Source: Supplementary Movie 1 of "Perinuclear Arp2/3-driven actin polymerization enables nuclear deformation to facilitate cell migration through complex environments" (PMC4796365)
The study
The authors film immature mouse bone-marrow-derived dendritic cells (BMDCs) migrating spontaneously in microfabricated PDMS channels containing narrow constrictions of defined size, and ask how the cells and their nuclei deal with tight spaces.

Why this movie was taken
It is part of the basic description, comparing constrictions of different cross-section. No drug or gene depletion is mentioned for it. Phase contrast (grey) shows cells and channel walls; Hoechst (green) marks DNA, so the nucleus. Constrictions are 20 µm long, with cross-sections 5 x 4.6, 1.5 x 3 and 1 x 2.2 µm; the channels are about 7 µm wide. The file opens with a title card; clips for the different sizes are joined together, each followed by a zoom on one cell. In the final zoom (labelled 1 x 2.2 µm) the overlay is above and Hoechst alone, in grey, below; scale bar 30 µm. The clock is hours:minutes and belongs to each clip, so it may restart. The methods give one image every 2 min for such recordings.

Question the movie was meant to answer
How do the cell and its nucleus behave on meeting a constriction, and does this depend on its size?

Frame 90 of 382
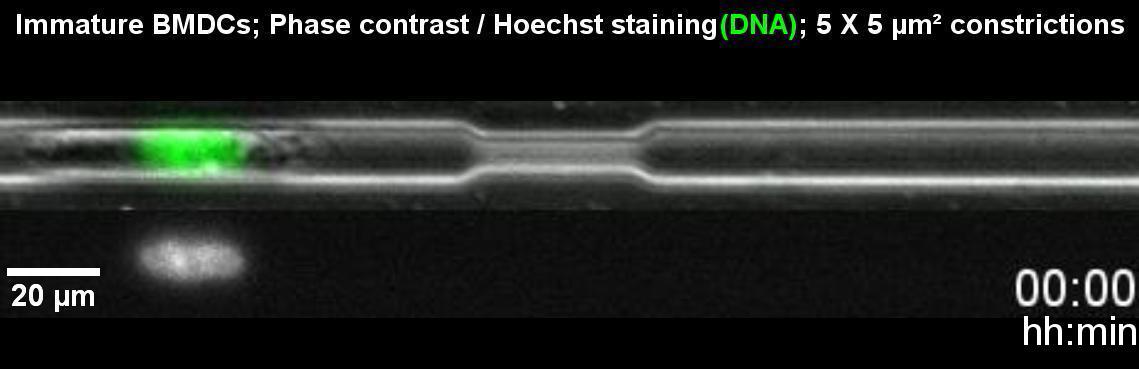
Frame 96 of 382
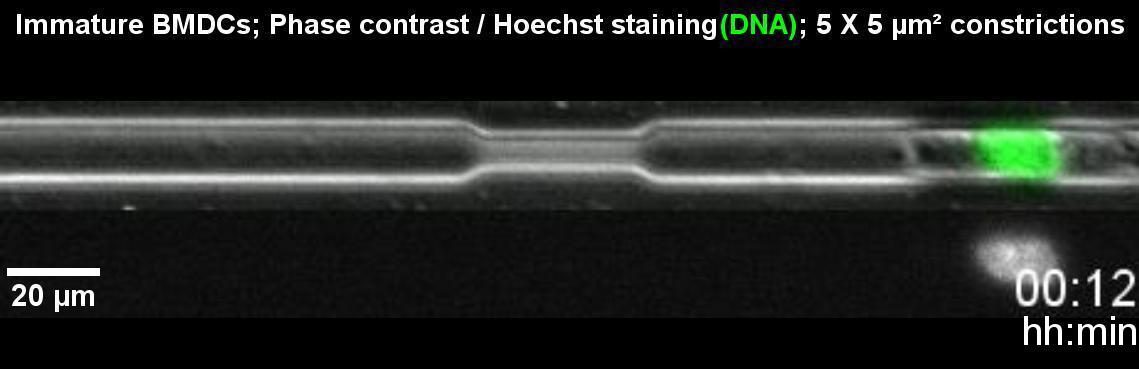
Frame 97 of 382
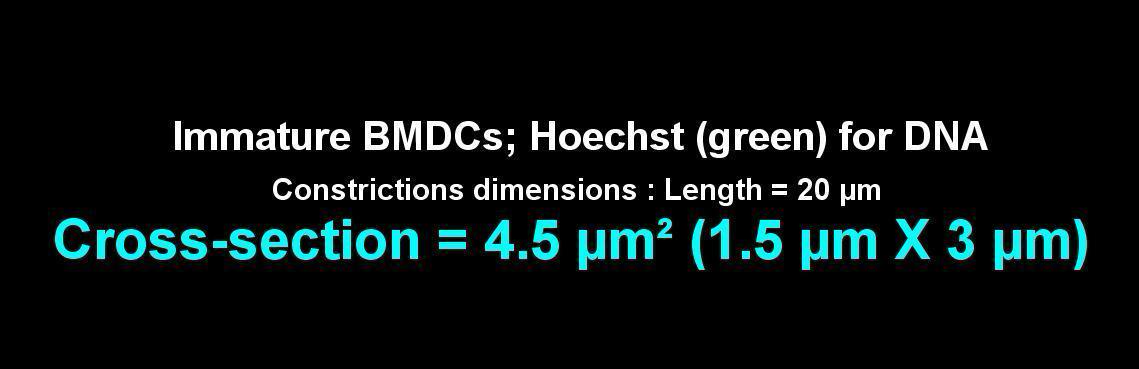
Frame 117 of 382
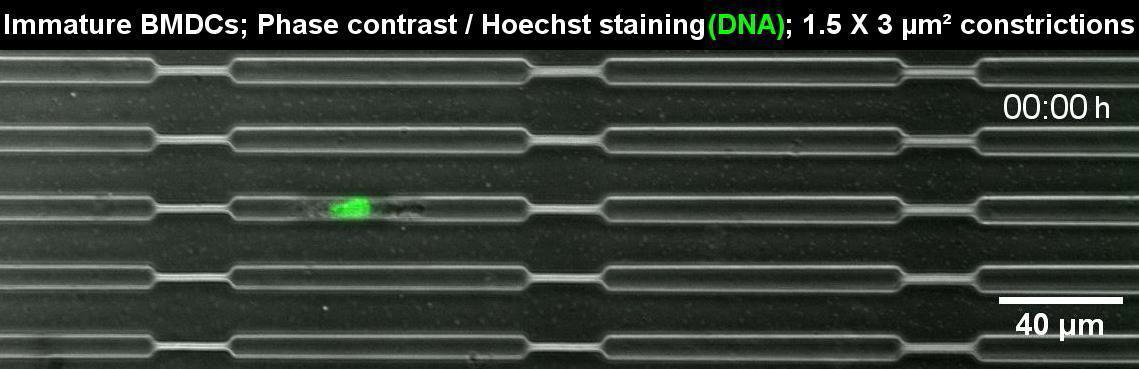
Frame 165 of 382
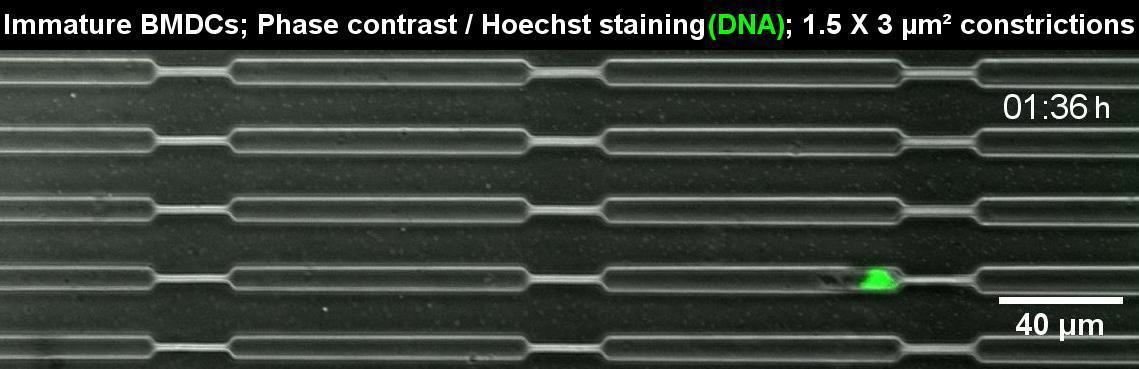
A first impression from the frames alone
A nucleus spanning the opening is withdrawn, apparently while cytoplasm still lies across. Seen: DNA spans the passage at 00:18-00:22 (notes), and at 00:28 the nucleus is compact back at the mouth it entered by, with rounded cell material still visible beyond the constriction. Inference: the nucleus may reverse before the old leading cytoplasm retracts, so the reversal could start from a new front or from nuclear recoil, with the old front becoming the tail. Persistent debris in the same channel is a caveat, although it lies further away.

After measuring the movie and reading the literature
Cell front retreats before threaded nucleus is withdrawn
In one filmed immune cell whose nucleus had been threaded right through a narrow gap, the leading end began to shrink first, and the nucleus then backed out, leaving before the last of the old front, which followed as the tail.

The cause of this reversal cannot be tested here: the cell carries no actin or myosin label. And the obvious control came out against a causal reading, because 2 of 2 measured passing cells also shorten their fronts. What follows is a sequence of events, not a mechanism.

The event is real. A dendritic cell moves left into a 1.5 x 3 µm constriction, its front emerges, and DNA is drawn out until it spans the passage and shows at both ends (frames 126-128, 00:18-00:22). At 131 the nucleus is compact at the mouth by which it entered, with cell material still beyond the opening. Subtracting the empty channel shows this is the old front and not the static debris.

The order suggested by the first reader is wrong. The far front peaks at 125 and has retreated 3 µm by 126, while the nucleus still advances; the nuclear centroid peaks at 127. The lead is two frames, 4 min. This meets the first reader's own refuting condition. The later part survives: the nucleus clears the passage at 131, the old front leaves the far chamber by 133 and follows as the tail. Withdrawal starts slowly and ends with a 17 µm tip movement in one frame, compatible with elastic help at the end.

Supplementary Movie 4 gives four more reversals at this size. Over the five, the front turns clearly first in three, weakly first in one, ambiguously in one, and the nucleus first in none. The nucleus is out before the old front in four, unresolved in one. In 4 of 4 LifeAct reversals the old front is the brighter end as the nucleus leaves or just after, but a passing cell reached a similar ratio, so this does not predict failure. One nucleus stayed threaded about 28 min, against immediate recoil.

Best reading: ordinary reversal of polarity with the nucleus carried along (about 65%; inferred).

The paper already has turning back as a class: non-passage times, aborted nuclear entry in Fig. 2e, non-passing LifeAct in Fig. 4 with nuclear fronts plotted past the constriction, and a partial entry and return in Supplementary Fig. 1E. I did not find the order of edges there. Protrusion retraction with repolarisation is known in dendritic cells (PMC7265309). What is left is small: DNA clearly past the exit was still withdrawn in 3 of 5 reversals. Only 1 of 5 had its centroid marginally past the middle, so a point of no return there is not excluded. Five cells, sampled every 2-4 min.

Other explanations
(1) Nucleus reverses before the front starts to retract (first reader): contradicted here (front 125, nucleus 127) and seen in 0 of 5 reversals; about 5%. Its weaker form, nucleus out before the last cytoplasm, is true in 4 of 5 and is expected from the nucleus lying near the entry side.
(2) Passive nuclear recoil starts it: for, the 17 µm tip movement in the last 2-min step; against, withdrawal starts slowly (10.9, 9.8, 6.4 µm) after the front has turned, and one LifeAct nucleus (1 of 4) stayed threaded about 28 min (frames 367-381). Not tested mechanically; about 15% as initiator, likely a helper at the end.
(3) A new front at the entry side starts it and pulls: its edge turns at 126-127, after the far front at 125, but signalling could precede edge motion; no actin data in this cell; about 15%.
(4) Debris or registration artefact: excluded by subtraction and time course; under 2%.
(5) Flow or pressure in the device: not measured; in the Movie 4 clip cells in one channel move in opposite directions, which argues against it; under 5%.

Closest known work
Nearest: PMC4796365 (source, opened): aborted nuclear entry and turning back, with non-passing nuclear fronts plotted past the constriction; lacks the order of edges on withdrawal. Nearest outside it: PMC7265309 (opened, passages): dendritic cells retract losing protrusions by local microtubule loss and actomyosin contraction, and collapsing a protrusion makes the cell repolarise; the passages read do not time a threaded nucleus backing out. PMC6627020 (opened, passages): nuclear recoil speeds HT1080 cells on forward exit from pores; not reversal. PMC8595366 (abstract only): polarity reversal of HL60 cells in straight channels. PMC12307229 (abstract only): central actin in leukocytes. Left as new: only the edge order in 5 reversals of a fully or partly threaded nucleus.

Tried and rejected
Intensity edge detector: split the cell and gave false positives in some empty frames; replaced by wall-darkening plus lumen-brightening. That one cannot see the front inside the constriction, gave spurious edges at threshold 8 in two frames (rear, 120 and 122), and its empty-frame maximum reached 19 units in one frame, above threshold; so edges were also checked by eye in the difference images. Front retreat as a predictor of failure: rejected, 2 of 2 passing cells shorten too. Front/rear LifeAct ratio as predictor: rejected (59/29 in a passing cell). 'Front strictly first in all LifeAct reversals': rejected on recheck, clear in 2 of 4. Recoil as initiator: not excluded. Other nuclei in the main 1.5 µm clip: no second withdrawal, so no within-movie repeat; a later middle-channel cell turned back before the constriction. Latrunculin panels: too coarse to score.

